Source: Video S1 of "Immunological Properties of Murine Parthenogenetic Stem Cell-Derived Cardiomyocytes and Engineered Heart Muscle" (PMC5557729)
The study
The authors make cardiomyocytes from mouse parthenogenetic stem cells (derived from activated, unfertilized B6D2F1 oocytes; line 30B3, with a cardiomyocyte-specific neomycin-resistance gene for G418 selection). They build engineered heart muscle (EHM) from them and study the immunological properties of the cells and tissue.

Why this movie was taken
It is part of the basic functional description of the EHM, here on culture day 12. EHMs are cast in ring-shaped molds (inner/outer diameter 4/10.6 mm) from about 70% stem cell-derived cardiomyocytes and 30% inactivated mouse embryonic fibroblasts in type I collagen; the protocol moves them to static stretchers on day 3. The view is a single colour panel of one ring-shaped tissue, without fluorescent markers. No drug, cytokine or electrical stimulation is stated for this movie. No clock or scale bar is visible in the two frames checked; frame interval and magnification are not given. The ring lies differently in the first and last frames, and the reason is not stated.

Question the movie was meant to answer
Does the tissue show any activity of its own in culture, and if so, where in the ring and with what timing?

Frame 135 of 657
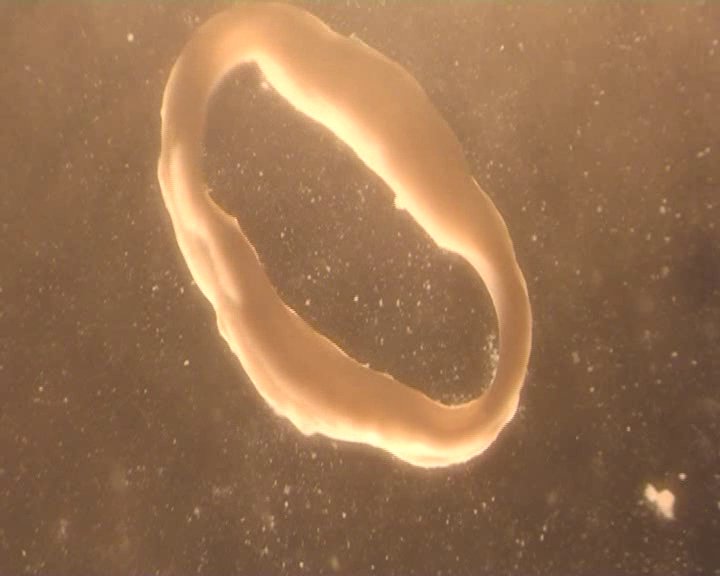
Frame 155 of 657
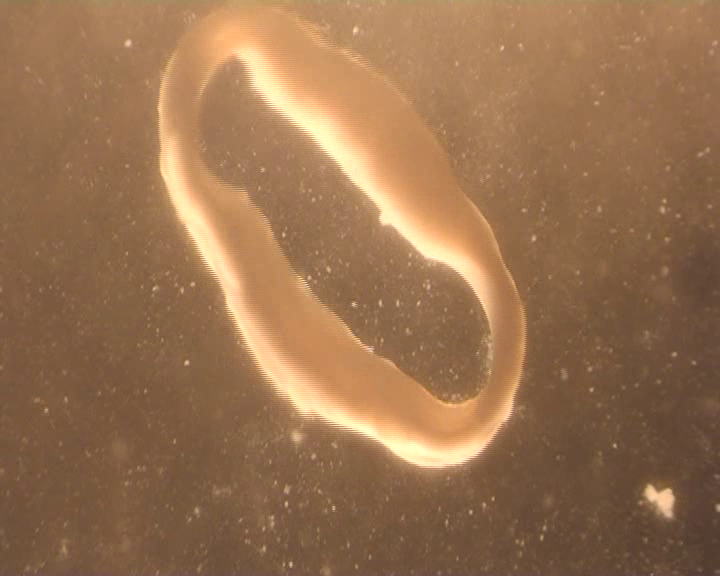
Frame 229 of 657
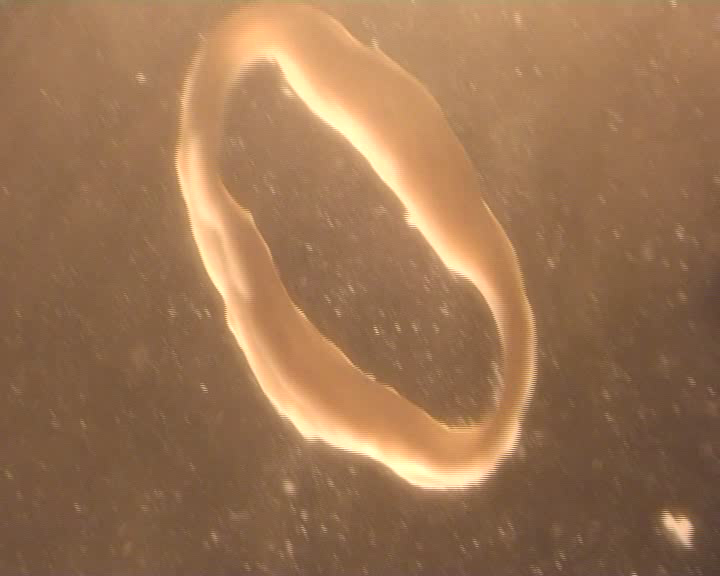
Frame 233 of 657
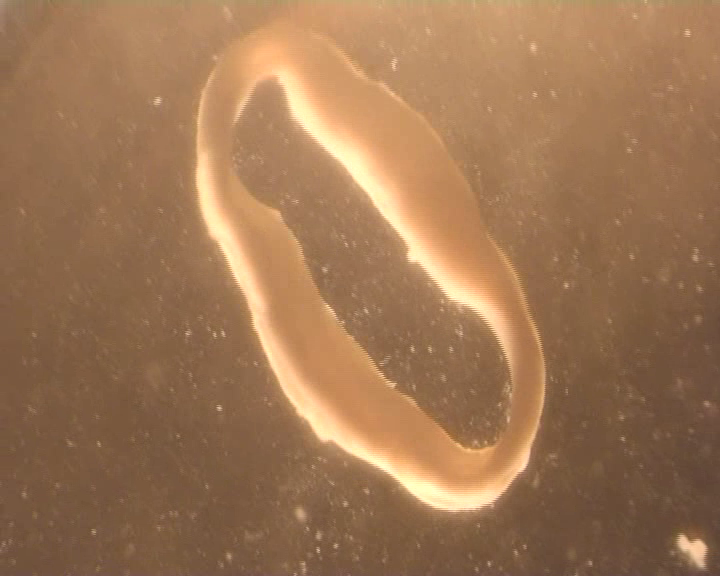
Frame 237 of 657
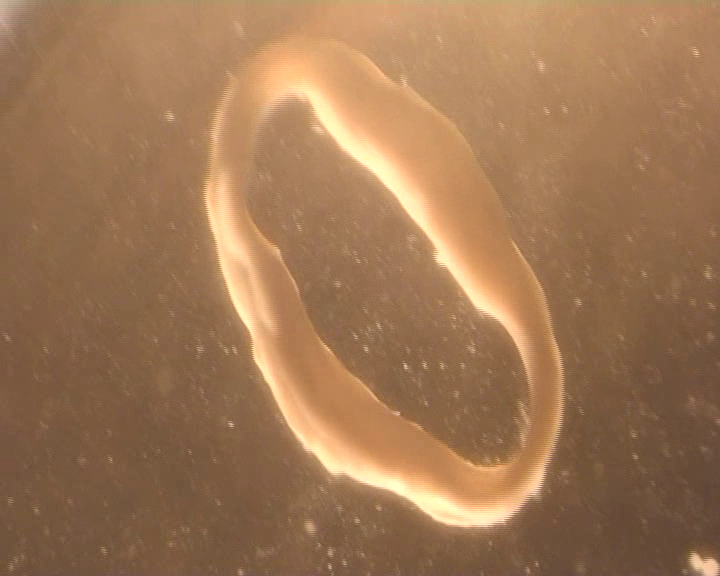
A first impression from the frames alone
Conduction improves while the rate rises, the opposite of ordinary rate-dependent block. Seen: the lower arm fails on some beats when the interval is about eight frames, yet follows every beat later when the interval has shortened to about seven and a quarter. Established: at fixed tissue properties a shorter interval leaves less recovery time and should worsen 2:1 block. Inference: the lower arm's recovery must have sped up during the movie by more than the interval shortened. Warming, washout of a handling effect, shorter action potentials, or improved coupling could each do this, and warming could explain the faster pacing as well.

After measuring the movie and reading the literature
Skipped beats in heart ring stop before speed-up
In one lab-grown mouse heart-muscle ring, one side missed 5 of the first 15 beats, twice after growing delays, and then followed all 71 later beats; the misses ended before any measurable rise in beat rate.

No voltage, calcium, temperature or fixed pacing was recorded, and this is one ring. Block and its cause are therefore inferred from motion.

The ring beats on its own, and its two long arms do not start as one unit. Following the edges of each arm in both fields of every kept frame gives 86 upper-arm beats, none missed. The lower arm fails on 5 of the first 15 and on 0 of the next 71. On failed beats it hardly thickens, 2.5-5 px against 10-17 px, and its outer edge moves about 6 px against 15-19 px, so it is mostly dragged by its neighbour.

The failures come in an order: 2:1, one 3:2 cycle, one 7:6 cycle, then 1:1. In the two cycles with several followed beats, the lower arm lags more and more, up to 1.1 and 1.0 frames, before it drops a beat. At the half-rise threshold no beat of the 71 later ones lags more than 0.5 frame, and no window of six rises as steeply; the sampling phase was steady, so aliasing does not explain it. Growing delay, a dropped beat and a reset point to Wenckebach-type block. Against a textbook form, the steps do not shrink, the trend is less smooth at the lowest and highest thresholds, and two runs are few.

The reader's timing needs correcting. The interval is 8.000 +- 0.006 frames over all the failing beats and does not shorten. It is 7.946 in the next eight beats and 7.351 at the end. Failures thus ended before a measurable rise in rate, but the rise begins soon after, so a small common cause such as warming is weakened and not excluded. The later rise would need over a degree in about 20 s if 6 percent per degree applies (rough inference).

The premise that a shorter interval must worsen block holds only at fixed tissue properties. A segment following every beat has a shorter action potential than one following every second beat (established knowledge), so the later half of the movie needs no further improvement. What needs a cause is the change in the first five seconds: local adaptation or recovery from handling is likeliest, and a new activation route is possible because the delay falls in one step.

The paper says only that the tissue beats; Figures 3 and 4 plot no rhythm. The other two movies cannot test it. Group beating has been known since 1873, and failed capture is reported in drug-treated engineered tissue. This is a well-measured new case of a known kind.

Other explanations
1. Warming drives both conduction and rate. For: shortening is first measurable in the eight beats right after recovery (7.946); beating of human stem cell cardiomyocytes rises about linearly with temperature (PMC10098744). Against: no shortening over the 15 beats with failures; the later 8 percent rise needs, by rough inference at 6 percent per degree, over 1 degree in ~20 s; a dish out of an incubator normally cools. Temperature unknown. 0.2.
2. Bistability of 2:1 and 1:1 (established knowledge). For: allows stable 1:1 at shorter intervals. Against: the route passes through 3:2 and 7:6. 0.15, compatible with the main reading.
3. Changed activation route after beat 14. For: delay falls from 1.0 to 0.1-0.2 frame across one failure and then stays low in 71 beats, a jump rather than a drift. Against: no phase jump in the upper arm. 0.2.
4. Weak contraction of excited tissue (mechanical alternans). For: electrical state not recorded. Against: delay growth; near absence of thickening. 0.07.
5. Imaging artefact. Against: both arms are in the same frames; stage shifts come at frames ~225-241 and from ~606, after recovery; sampling phase steady. 0.01.

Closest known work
PMC11604727 (opened): history of Wenckebach group beating, shown by Luciani in the isolated frog heart in 1873. Same: group beating with dropped beats. Differs: heart rather than engineered ring; no recovery at fixed rate described.
PMC4160570 (opened, passages): rat engineered heart tissue; failure of capture under 4-aminopyridine. Same: engineered tissue that fails to follow beats. Differs: drug, electrical stimulation.
PMC10098744 (opened, passages): temperature and beating frequency of human stem cell cardiomyocytes; bears on the warming rival only.
PMC10604593 (opened, passages): review of block and re-entry in tissue models; no such recovery in the passages read.
PMC11001295 (not opened): contracting human cardiac rings.
Left as new: only the instance, one drug-free engineered ring passing 2:1, 3:2, 7:6 to 1:1 at a constant interval. Older chick and frog work was searched for but not found, so absence in print is not shown.

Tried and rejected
Brightness segmentation of the whole ring: missed the dim outer upper arm and jumped late, so not used. Whole-frame difference: mixes arms and stage motion. The 12-frame peaks in S2 and S3 look like compression keyframes, not beats. Late single-interval variation (7.0-7.8) is probably sampling aliasing; block means used. Lower inner-edge amplitude is noisy before frame ~40, so outer edge and thickness used. The idea that sampling phase made the delay trend was tested and rejected.

